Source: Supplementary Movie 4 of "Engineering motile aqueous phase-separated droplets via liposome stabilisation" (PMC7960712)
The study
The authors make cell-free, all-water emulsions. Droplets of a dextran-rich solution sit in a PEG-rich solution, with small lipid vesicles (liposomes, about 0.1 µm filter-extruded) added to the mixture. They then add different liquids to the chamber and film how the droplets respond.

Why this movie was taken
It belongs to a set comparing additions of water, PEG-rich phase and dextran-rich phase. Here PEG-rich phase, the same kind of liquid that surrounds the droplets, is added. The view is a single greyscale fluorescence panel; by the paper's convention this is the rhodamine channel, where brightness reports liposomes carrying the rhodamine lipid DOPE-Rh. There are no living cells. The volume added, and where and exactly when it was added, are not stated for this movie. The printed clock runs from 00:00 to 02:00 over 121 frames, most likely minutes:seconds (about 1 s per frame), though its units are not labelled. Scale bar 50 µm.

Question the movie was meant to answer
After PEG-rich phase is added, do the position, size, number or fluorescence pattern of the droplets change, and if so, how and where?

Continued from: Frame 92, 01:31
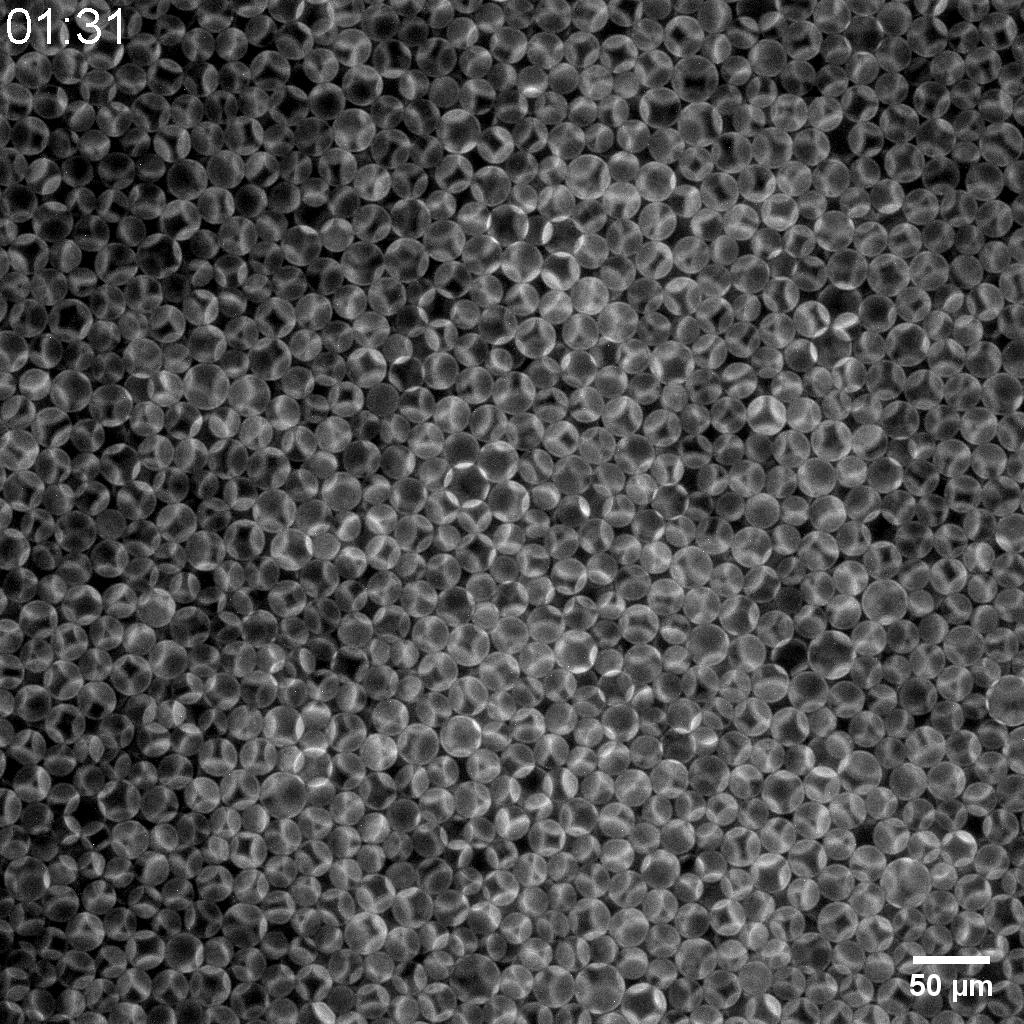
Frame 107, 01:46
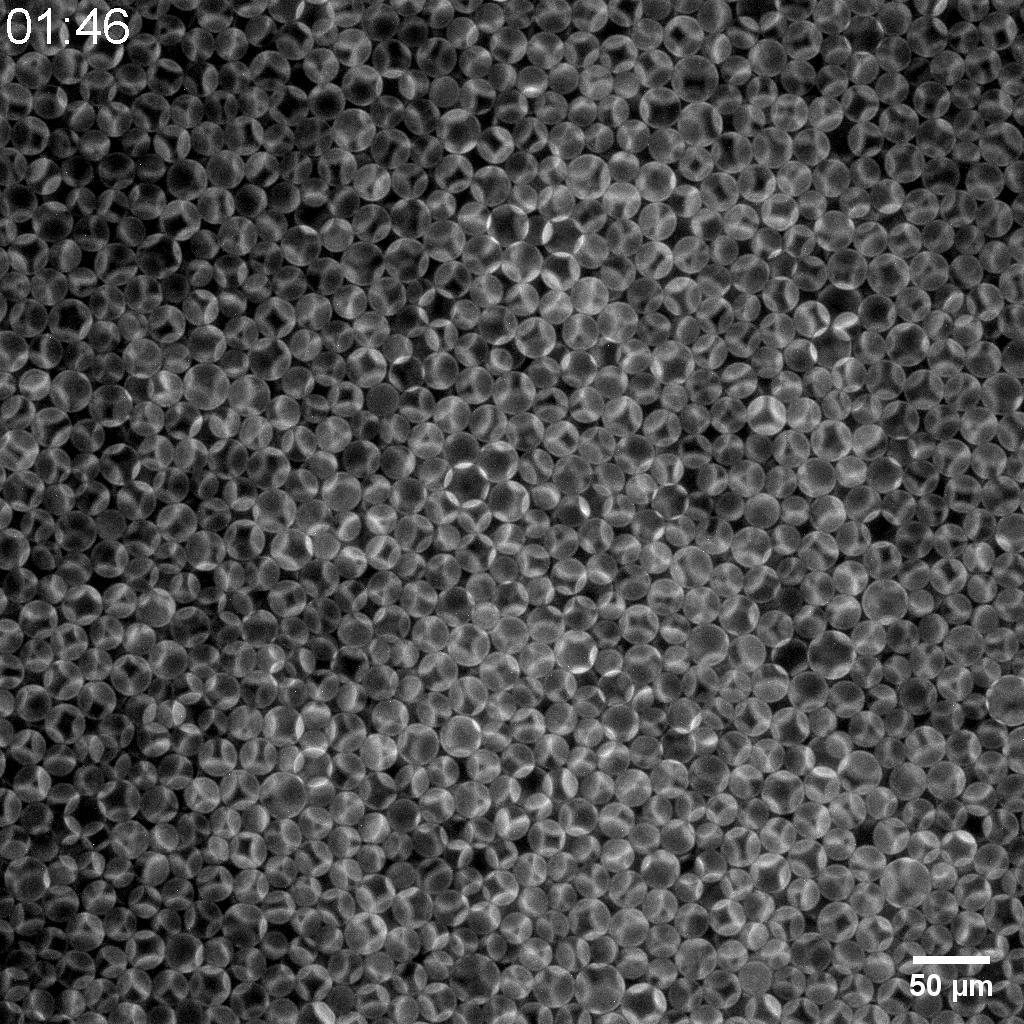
The emulsion is quiet between 01:31 and 01:46: I make out no further sudden rearrangement within the pile. The droplets keep their neighbours, diameters and round outlines, and DOPE-Rh stays at the same rims and contact patches. The signal fades by only about 2%, with no brightening of the PEG-rich gaps to suggest that liposomes are coming off.

The round outlines add one point about forces. Interfaces between two watery phases have very low tension, typically 10⁻⁷ to 10⁻⁴ N/m (PMC5062572), so modest shear can stretch droplets of this size, and even a jammed droplet unable to move might deform if liquid were pushing strongly through the pile. None elongates here, so stress on this layer is probably small, unless the liposome coat stiffens the surface.

This calm fits a coat that protects most contacts and a near-balanced surrounding phase, but without visible arrival of the added PEG-rich phase it still cannot be assigned to that addition.

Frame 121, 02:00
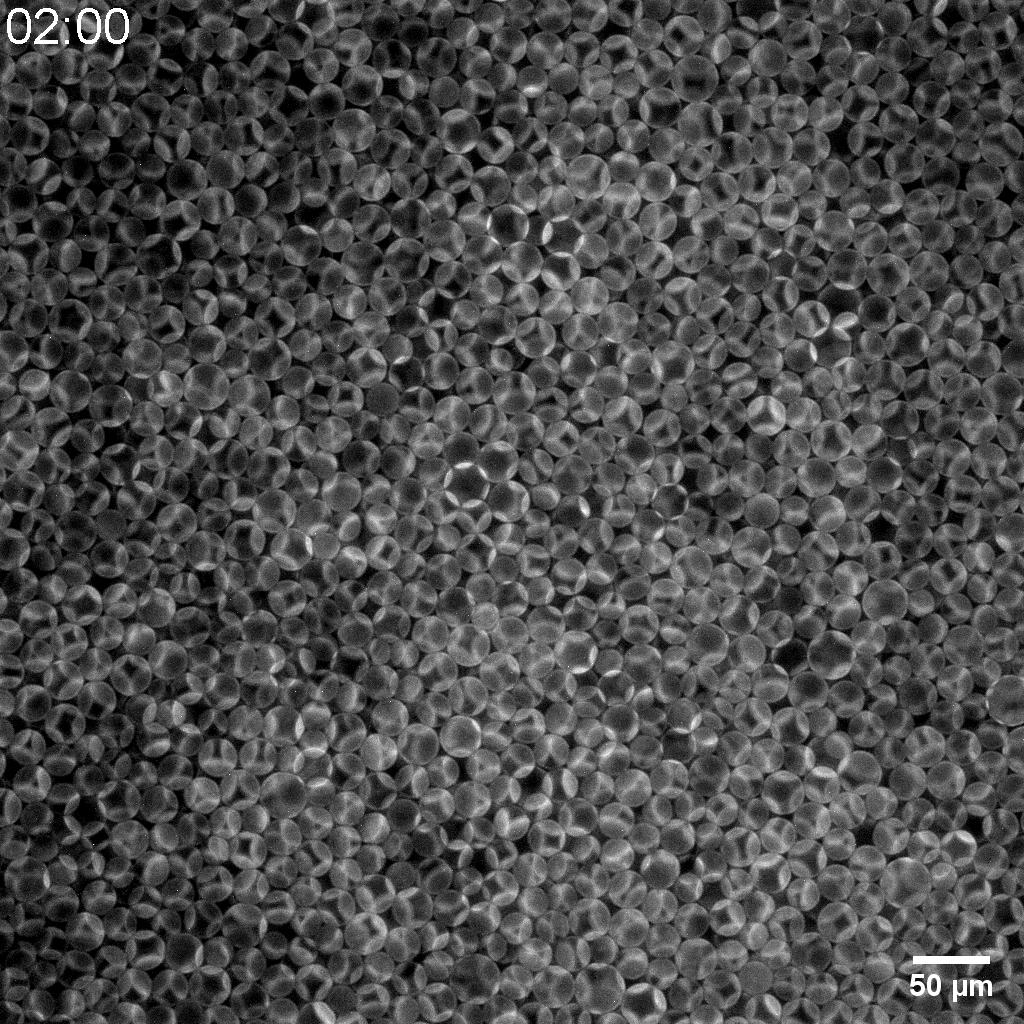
The pile ends the recording nearly at rest: between 01:46 and 02:00 the droplets keep their neighbours, diameters and round outlines, apart from a slight dimming of an overlap on one droplet. DOPE-Rh stays at the same rims and contact patches, including the ring around the closely surrounded droplet, so the liposomes show no sign of leaving.

Over the full two minutes the sharper layer holds its positions to about a micrometre and shows no average change in diameter. A few sudden local changes between 00:20 and 01:31, mainly in another layer, are the exception and probably include fusions, so the droplet number may have fallen slightly. The signal fades by about 14% on average, from roughly 2% to 24% across the pile, too uneven for uniform bleaching; slow tilt, a focus change or slight settling of the layers may contribute.

If PEG-rich phase did reach these droplets, the simplest reading is that it matched their surroundings and arrived gently, giving little drive for water exchange or motion. The liposome coat then resists fusion at most contacts without abolishing it. The missing sign of arrival still limits that conclusion.

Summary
This cell-free emulsion consists of dextran-rich droplets in PEG-rich liquid, with DOPE-Rh liposomes outlining their interfaces. In related emulsions, particles at this boundary slow fusion while letting water and small solutes pass. From 00:00 to 02:00 the crowded droplets, median about 22 µm across and mostly 14–28 µm, stay round and separate. I detect no collective flow, swelling or shrinkage, and the droplet with a ring of bright contacts keeps its neighbours throughout.

The pile is not completely still. Sudden local changes occur near 00:21, 00:36, 00:53, 00:55, 00:58, 01:25 and 01:31. In the clearest, a small droplet disappears as a larger neighbour's edge moves towards it, and another droplet grows from about 17 to 20 µm within one second. These are probably fusions, mainly above or below the sharpest layer, although no joining is resolved and slipping in depth could explain some. The overall fading, about 14%, is uneven and need not be bleaching alone.

The stability fits a liposome coat that resists most fusion and a nearly balanced surrounding phase. Neither cause is proven, because the added liquid's arrival is not visible.

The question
The movie answers partly. In the imaged region most droplets hold position to about a micrometre, and their average diameter does not change. A few local changes are probably fusions, so number may fall slightly and a few droplets enlarge; they are scattered, without a front or common direction. DOPE-Rh remains at the rims, and the gaps do not brighten as liposome release would predict. Some overlap patches change: those on a three-armed droplet brighten smoothly from about 00:10 to 01:15 and then level off, while it keeps its size and place.

No frame shows when, or whether, PEG-rich phase reached these droplets. In the companion movie with dextran-rich phase, droplets move tens of micrometres within two minutes and a large droplet-free space opens. The near stillness here is therefore consistent with little response to matched liquid. The comparison is imperfect, because that emulsion is much less crowded and the timing of addition here is unknown.

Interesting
1. Many droplets have dim square or star-shaped centres bordered by bright lenses. This probably reveals a second layer, with several droplets overlapping each one in the other layer, rather than lipid domains. The sudden events support it, because overlaps with one hidden droplet vanish from three neighbours at once. I am fairly confident; confocal stacks would separate overlap from true contact.

2. Suspected fusions are rare, sudden and local, and the neighbours relax without a cascade. Perhaps a contact fails where the liposome coat is thin. In the companion movie without liposomes, some droplets merge within seconds, which fits a protective coat. My confidence in fusion is moderate, and low for the cause. Fast confocal stacks with labelled dextran, with and without added PEG-rich phase, would test whether volume is conserved and whether the addition raises the rate.

3. Small droplets persist beside larger ones, so no gradual transfer of dextran between them is visible. Low interfacial tension could explain this without the coat, and two minutes is short. I am confident of the persistence but not the cause. Hours-long imaging at different liposome doses, with photobleaching of labelled dextran in single droplets, would compare size change with molecular exchange.

